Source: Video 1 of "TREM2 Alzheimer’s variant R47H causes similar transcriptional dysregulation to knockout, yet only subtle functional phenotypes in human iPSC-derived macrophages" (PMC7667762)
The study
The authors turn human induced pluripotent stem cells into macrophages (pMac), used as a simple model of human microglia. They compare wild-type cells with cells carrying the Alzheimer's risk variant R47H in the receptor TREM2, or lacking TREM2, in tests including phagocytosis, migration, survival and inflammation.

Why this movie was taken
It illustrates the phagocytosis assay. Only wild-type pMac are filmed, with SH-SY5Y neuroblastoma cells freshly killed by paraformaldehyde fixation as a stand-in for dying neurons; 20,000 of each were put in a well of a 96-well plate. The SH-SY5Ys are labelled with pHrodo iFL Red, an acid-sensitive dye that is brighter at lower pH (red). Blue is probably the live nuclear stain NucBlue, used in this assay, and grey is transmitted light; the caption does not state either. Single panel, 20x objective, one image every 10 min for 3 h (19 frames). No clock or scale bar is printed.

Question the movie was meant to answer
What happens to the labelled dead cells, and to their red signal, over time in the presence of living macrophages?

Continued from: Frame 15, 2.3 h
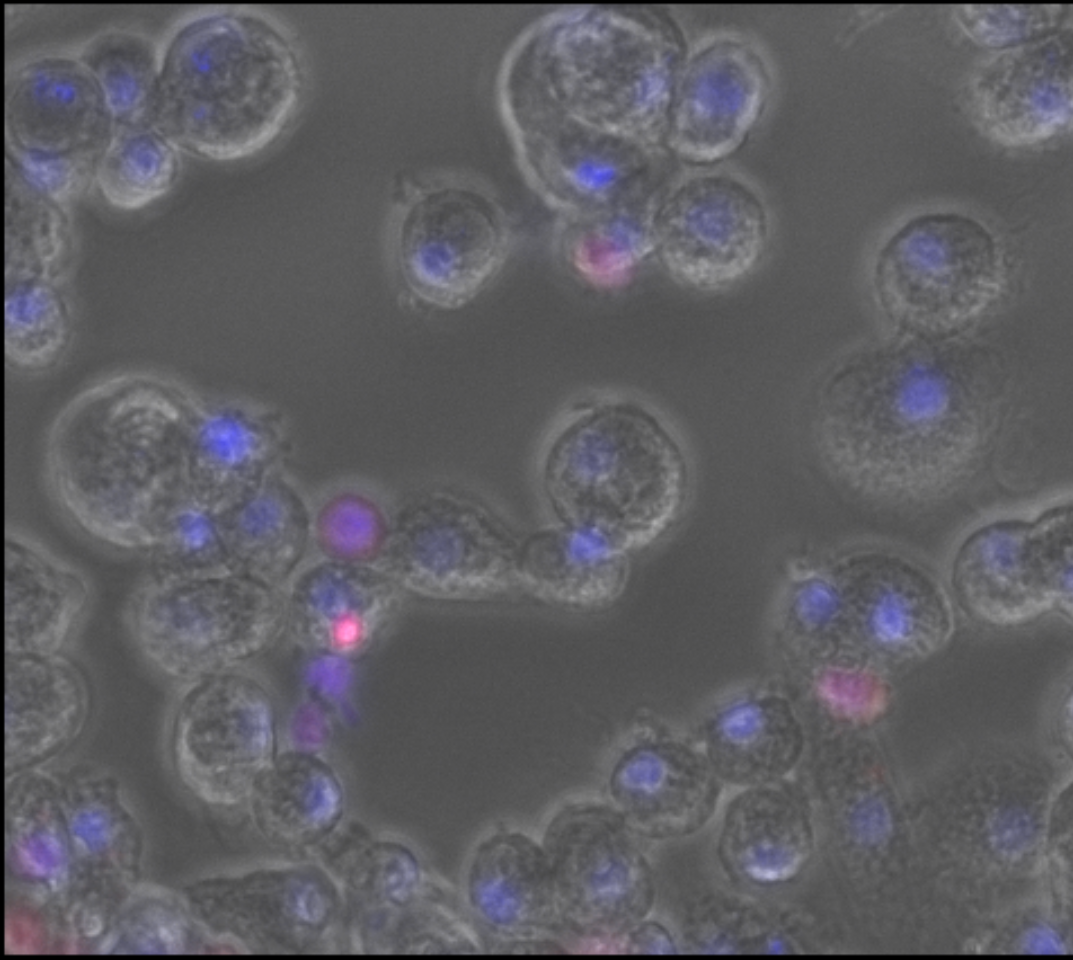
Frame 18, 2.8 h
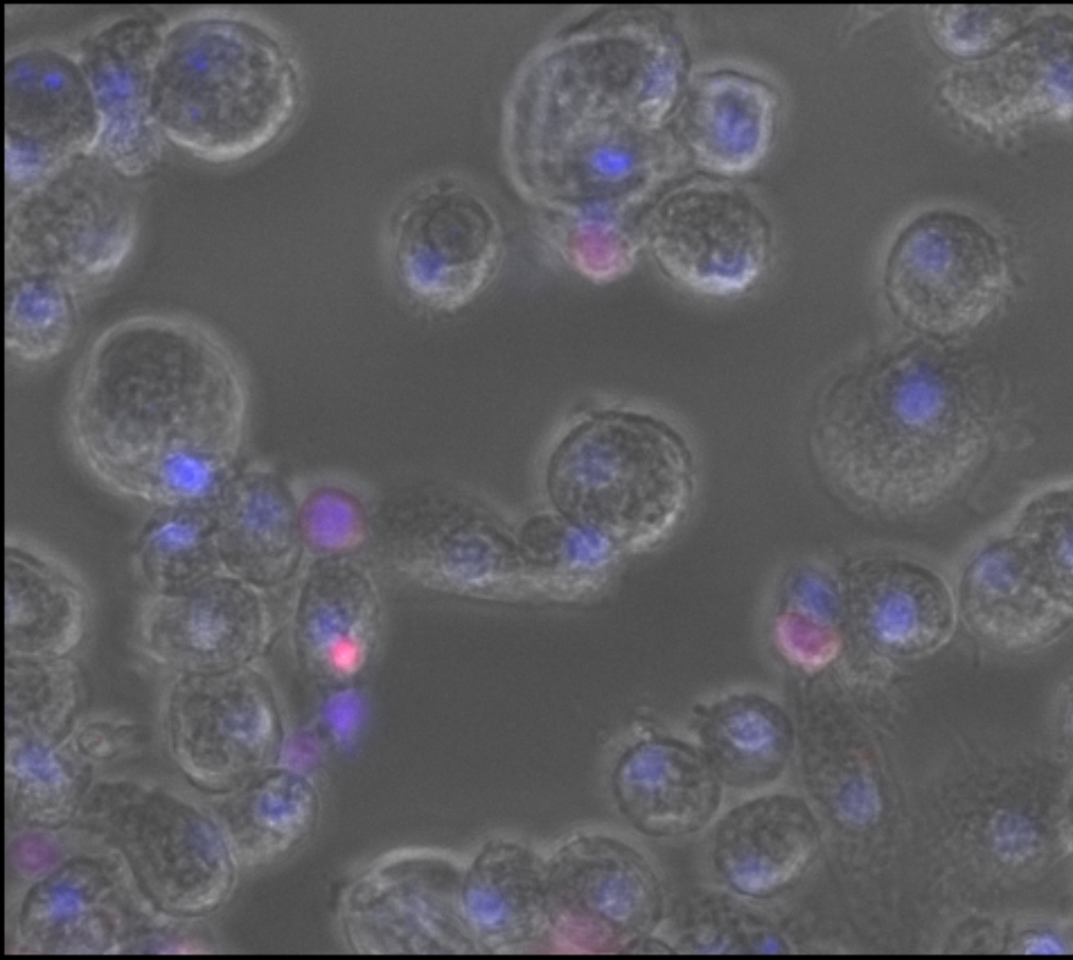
The small macrophage is keeping its bite of corpse in an acidic compartment. For thirty minutes the compact pHrodo body stays intense beside the nucleus and moves with the cell, as expected of a phagosome whose V-ATPase holds the pH low; its core is at the display's limit, so a further pH change could be hidden, and digestion itself is not visible. The cell then lengthens back toward the remnant until they nearly touch. The remnant, now rounder, and its second lobe remain dim, so no second bite is shown.

In the right-hand group, the small macrophage stretches away from its larger neighbour, then shortens as the corpse is drawn against it. The neighbour stays put, so the tether probably belongs to the small cell. Without clear brightening, this is capture, not proven uptake. The original holder keeps its faint pHrodo speck after the corpse has gone, supporting a retained fragment.

Beneath the giant macrophage, the corpse becomes rounder within a bright margin, possibly renewed wrapping, but does not acidify. The macrophage at the lower-left edge separates from its dim corpse, so no whole corpse was taken there. The left-hand corpse remains unacidified.

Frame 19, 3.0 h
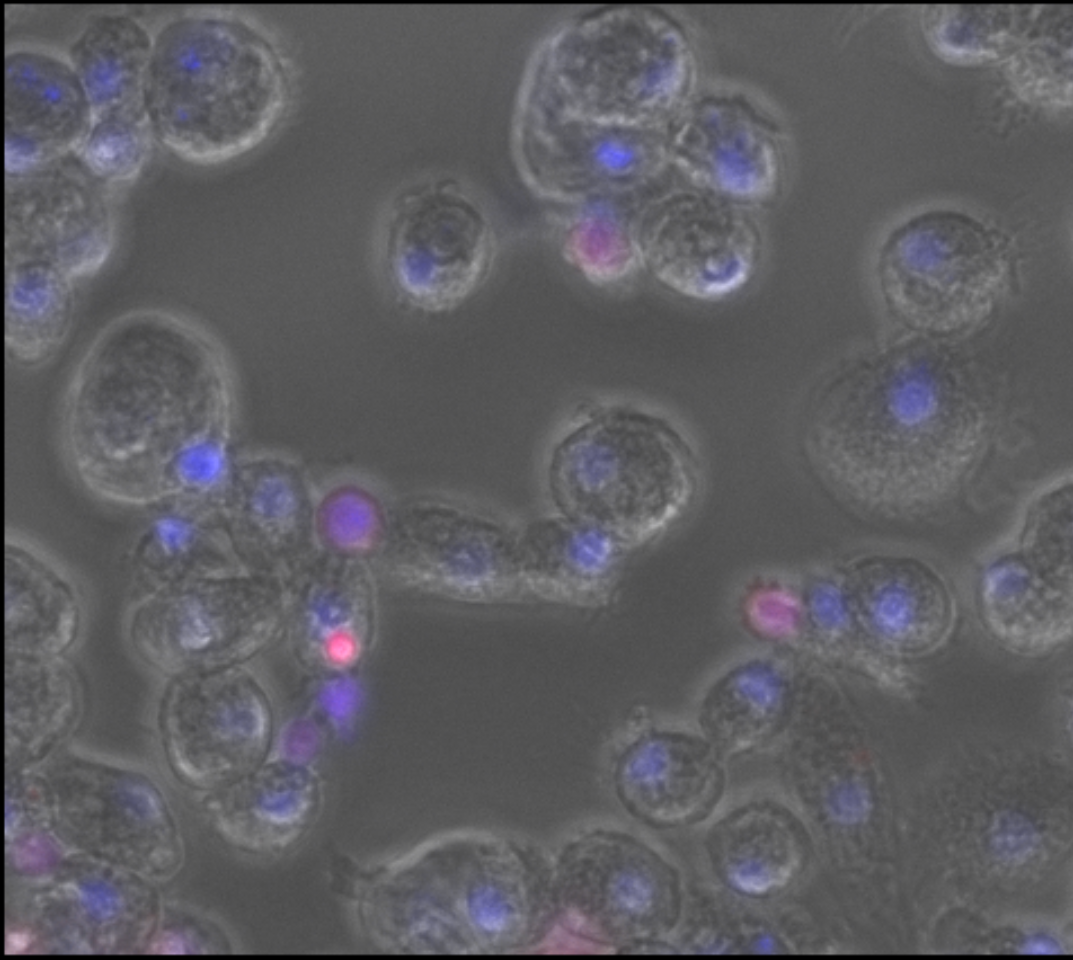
The small macrophage still holds its acidified bite at the final time point, while the capturing cells handle their corpses without starting a clear second acidification. The bite stays compact and intense in pHrodo beside the nucleus, and the remnant closes the gap to the cell. The remnant and second lobe remain dim even so, which fits brightening that needs internalisation rather than proximity.

In the right-hand group, the corpse swings around the small macrophage to the side facing away from its larger neighbour. This strengthens the case that the small cell holds the tether. Another macrophage moves toward this pair, though random crawling could explain it.

The left-hand corpse shifts toward the elongated macrophage as that cell shortens, probably through pulling, although a crowd macrophage also advances behind it. The "giant" remains a broad outline holding a distinct round cell and the compact, pHrodo-negative nucleus, so it may be a spread cell overlapping others. Visible efferocytosis over three hours is therefore slow and selective: many contacts, one convincing acidified bite among the corpses followed, and only faint specks as possible smaller ones.

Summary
Macrophages clear corpses by finding them, binding eat-me ligands, wrapping them in actin-driven membrane, and acidifying the sealed phagosome; pHrodo brightens at that last step. From 0 to 0.5 h, macrophages crawled and held corpses whose pHrodo was mostly dim. From 0.8 to 1.7 h they gripped, shifted and partly surrounded corpses, but early candidates for whole-corpse uptake separated again or proved to be overlap. Just before 1.7 h, a small macrophage moved about one cell width onto the two-lobed corpse. That corpse's total pHrodo had been flat since the start; between 1.8 and 2.0 h it rose by about a third and its peak at least 1.7-fold. By 2.3 h an intense, compact body lay beside the macrophage's nucleus, apart from a dim remnant that kept much nuclear stain. It stayed intense and travelled with the cell to 3.0 h, probably in an acidified phagosome. In the right-hand group, a small macrophage hauled its corpse about without clearly acidifying it. Slow steps after contact therefore probably limited clearance, since most contacts never produced a bright signal.

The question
Living macrophages contact, drag and partly surround the dead cells. In one clear case, a macrophage takes corpse material in, and its pHrodo signal becomes compact and much brighter. The frames at 1.7, 1.8, 2.0 and 2.3 h show this, and those to 3.0 h show the signal persisting. Corpses that stay outside, such as the left-hand one, remain dim despite long contact, which supports brightening as a report of acidic internalisation.

The movie answers the question partly. It gives one convincing example, seen in projection. It has no macrophage-free control or acidification blocker, and does not show digestion, typical uptake rates or any role for TREM2. In the paper's companion movie, where wild-type pMac receive labelled synaptosomes, bright pHrodo bodies rise from 3 to about 73 in a field of about 160 nuclei over the same three hours. Acidification by these cells is therefore not rare in general; whole fixed corpses may be harder prey, although dose and display differ.

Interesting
First, the macrophage took a bite and left a remnant (1.8–2.3 h), keeping much of the pHrodo-labelled material and leaving most of the nuclear stain. This is surprising, because gentle fixation stiffens target cells and suppresses macrophage nibbling of antibody-coated prey (PMC11838726). It could be trogocytosis-like nibbling, or uptake of a fragment already loose. I am fairly confident of partial uptake, less of mechanism. Confocal stacks with a membrane dye, with and without actin inhibition, would test it.

Second, two macrophages that lost their corpses kept faint pHrodo specks. At the lower-left edge a strand joined cell and corpse at 1.3 h, and a separate speck remained by 1.8 h. In the right-hand group a speck attached to the corpse by 1.8 h stayed with the original holder from 2.3 to 3.0 h. Both may be small bites. Confidence is moderate that material was left behind, low that it was acidified; autofluorescence is possible, although clear specks were confined to cells that had touched corpses. Lysosome labelling, bafilomycin and unlabelled corpses would test it.

Third, the corpses gain nuclear stain gradually while their pHrodo stays steady. In the two-lobed corpse it roughly doubles by 1.7 h, and in the left-hand corpse it rises by about 70% from 0.2 to 3.0 h. Stain probably penetrates fixed cells slowly, so a shift in colour balance is not acidification; overlapping nuclei and focus may add to it. I am fairly sure of the gain, less of its cause. Imaging corpses alone, with separate channel measurements, would test it.

